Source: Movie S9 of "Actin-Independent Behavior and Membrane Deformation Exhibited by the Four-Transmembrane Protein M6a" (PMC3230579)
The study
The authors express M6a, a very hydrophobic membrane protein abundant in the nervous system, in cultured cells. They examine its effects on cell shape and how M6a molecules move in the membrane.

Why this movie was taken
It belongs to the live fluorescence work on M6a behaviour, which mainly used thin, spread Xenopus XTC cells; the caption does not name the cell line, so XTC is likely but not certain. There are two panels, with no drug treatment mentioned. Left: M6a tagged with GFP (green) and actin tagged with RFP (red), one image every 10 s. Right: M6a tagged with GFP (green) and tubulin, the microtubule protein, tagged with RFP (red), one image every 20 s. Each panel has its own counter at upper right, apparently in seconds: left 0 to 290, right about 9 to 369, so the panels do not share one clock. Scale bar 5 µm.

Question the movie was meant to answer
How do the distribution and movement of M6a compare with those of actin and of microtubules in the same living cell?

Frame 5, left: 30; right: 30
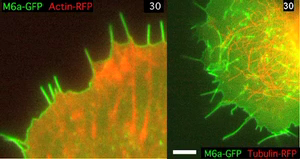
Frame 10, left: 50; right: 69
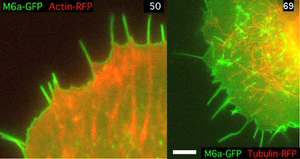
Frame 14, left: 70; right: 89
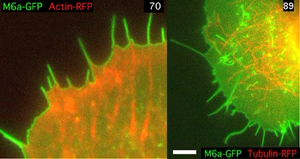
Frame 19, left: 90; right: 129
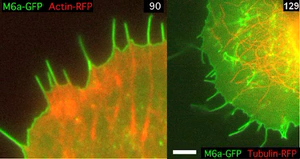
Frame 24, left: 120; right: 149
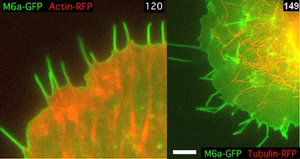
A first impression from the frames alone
M6a rim looks weakest where the sheet advances fast and strongest where the edge stalls or retreats. Seen: the sheet that jumps forward by 10 s has actin up to its front but only a faint M6a rim, which is clearer at 20-30 s. Weak rims recur at the filling notch at 40 s and the filling step at about 150 s. New filopodial stubs in the same margin carry M6a as soon as they are visible, and the retreating bay and shoulder have a bright rim at 220-260 s. Inference: M6a may enter highly curved tubes or folds readily but be sparse, diluted or excluded at a fast flat edge, which would separate filopodial from lamellipodial membrane. Retreat can also curl the edge and stack membrane, and sequential colour capture could leave an actin fringe on a moving edge.

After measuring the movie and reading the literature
Fresh cell edges may carry less M6a
In one of two cells measured, stretches of margin that had just pushed forward carried a modestly fainter line of the membrane protein M6a than the rest of the edge, but the result depends on how the edge is drawn and its cause is untested.

The tests that would decide this finding, a neutral membrane marker in the same cell, sheet height and simultaneous colours, cannot be run on these movies. What follows is a description of one margin, with a failed repeat in a second cell.

M6a lines the whole margin of the actin-labelled cell, on filopodia and on the sheet between them. The first reader proposed that the line fades where the sheet advances and strengthens where it stalls or retreats. I removed repeated frames and measured the rim as peak green over nearby interior at 30 time points. Still margin had a median ratio of 1.30; margin that had moved 2-4 pixels forward (0.4-0.9 µm) in 10 s had 1.16. All 16 time points with such advance lay below their frame median, though only 9 by more than 0.1 and several on one or two points. Shuffling velocities along the contour gave p = 0.016.

The evidence against is substantial. The trend vanishes when actin defines the edge or when the green threshold is tight, and it is absent in the tubulin cell. After 190 s there is no rank trend.

Speed is also not the full story. The first web nearly stops by 20 s, yet its rim stays weak to 60 s; it peaks at 90 s and then weakens again. At 20-60 s a green line lies inside the web at the old edge position, seen in one web only.

Retreating edge was not brighter (-0.019 ± 0.031). The glow at 210-260 s is one corner patch beside blurred membrane, while the bay front is ordinary to weak. Stubs carry M6a, but they are found by their M6a, so early loading is untested.

Two causes remain close. A fresh web may simply be thin, so that any membrane label would show a weak rim. Or M6a, which the paper says diffuses at 0.041 µm²/s and is trapped at the edge, may not fill new margin as fast as it forms. Active exclusion is unlikely, since M6a inside the web is near body level. The actin fringe fits a colour delay of a few seconds, which cannot affect a green-only ratio.

The paper reports edge trapping, persistence on withdrawing edges, and actin-rich deposits almost lacking M6a. In movie S7 one new sheet has little M6a, but antibody had clustered the protein. Curvature sorting against neutral markers is known for Piezo1. What is left as new is a possible, unreplicated dimming of M6a on freshly advanced margin.

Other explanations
1. Incomplete M6a loading of new edge, about 35%. M6a reaches the edge by diffusion and capture, and a sheet jumping 1-2 µm in 10 s outruns it. For: 16 of 16 advancing time points dimmer; inner line at the old edge in 1 web; the paper's D of 0.041 µm²/s gives sqrt(4Dt) = 1.3 µm in 10 s (my inference, assuming membrane does not ride with the edge). Against: null with the actin-defined edge, with a tight green mask and in the second cell; the web rim rises only at 90 s and falls again, which simple reloading does not predict.
2. Measurement artefact, about 17%. For: result depends on mask, compression, chroma subsampling, focus changes. Against: weak rim visible by eye at 10 s; simulated motion blur of 1 px leaves the peak at 1.15, 3 px lowers it to 1.10; colour delay cannot alter a green-only ratio.
3. Active exclusion from a flat actin-driven front, about 8%. For: Fig 6D actin deposits with almost no M6a (latrunculin), M6a-poor sheet in S7 (antibody). Against: M6a in the web interior is near body level (0.97-1.13).
4. Retreat concentrates M6a: not supported (-0.019 ± 0.031); the bright bay corner is better read as a lifted or folded patch.

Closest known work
Nearest: PMC3230579 (opened, passages read): same protein and movie; gives edge trapping, persistence on withdrawal, D, curvature proposal. Left as new: only a possible dimming on recently advanced margin, 1 of 2 cells. It describes Sheetz et al. (ref 63; not opened): antibody beads on M6a diffusing along the growth cone edge. PMC9719557 (opened, passages read): Piezo1 depleted from filopodia relative to GPI and CaaX, curvature sorting with the neutral reference missing here; other protein, opposite sign, no edge-speed test seen. PMC6131581 (opened, passages read): Gpm6a C-terminus and filopodia; no edge-speed result found. PMC4634128 and PMC10203436 seen only as search abstracts.

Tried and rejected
Retreat makes the rim brighter: rejected as a general rule (with threshold 110 fast retreat is even dimmer, -0.193). Actin-defined edge: effect absent. Tubulin cell: not replicated. Lasting recovery of the web rim: not supported, 1.28 at 90 s falls to 1.09 at 110 s. Motion blur as sole cause: weakened by simulation. Colour delay as cause of rim dimming: rejected, green alone was used; it may explain the actin fringe. The >4 px class was discarded because filopodium bases and mask merging dominate it. S10: edge nearly still. First loose mask sat outside the cell and was discarded.

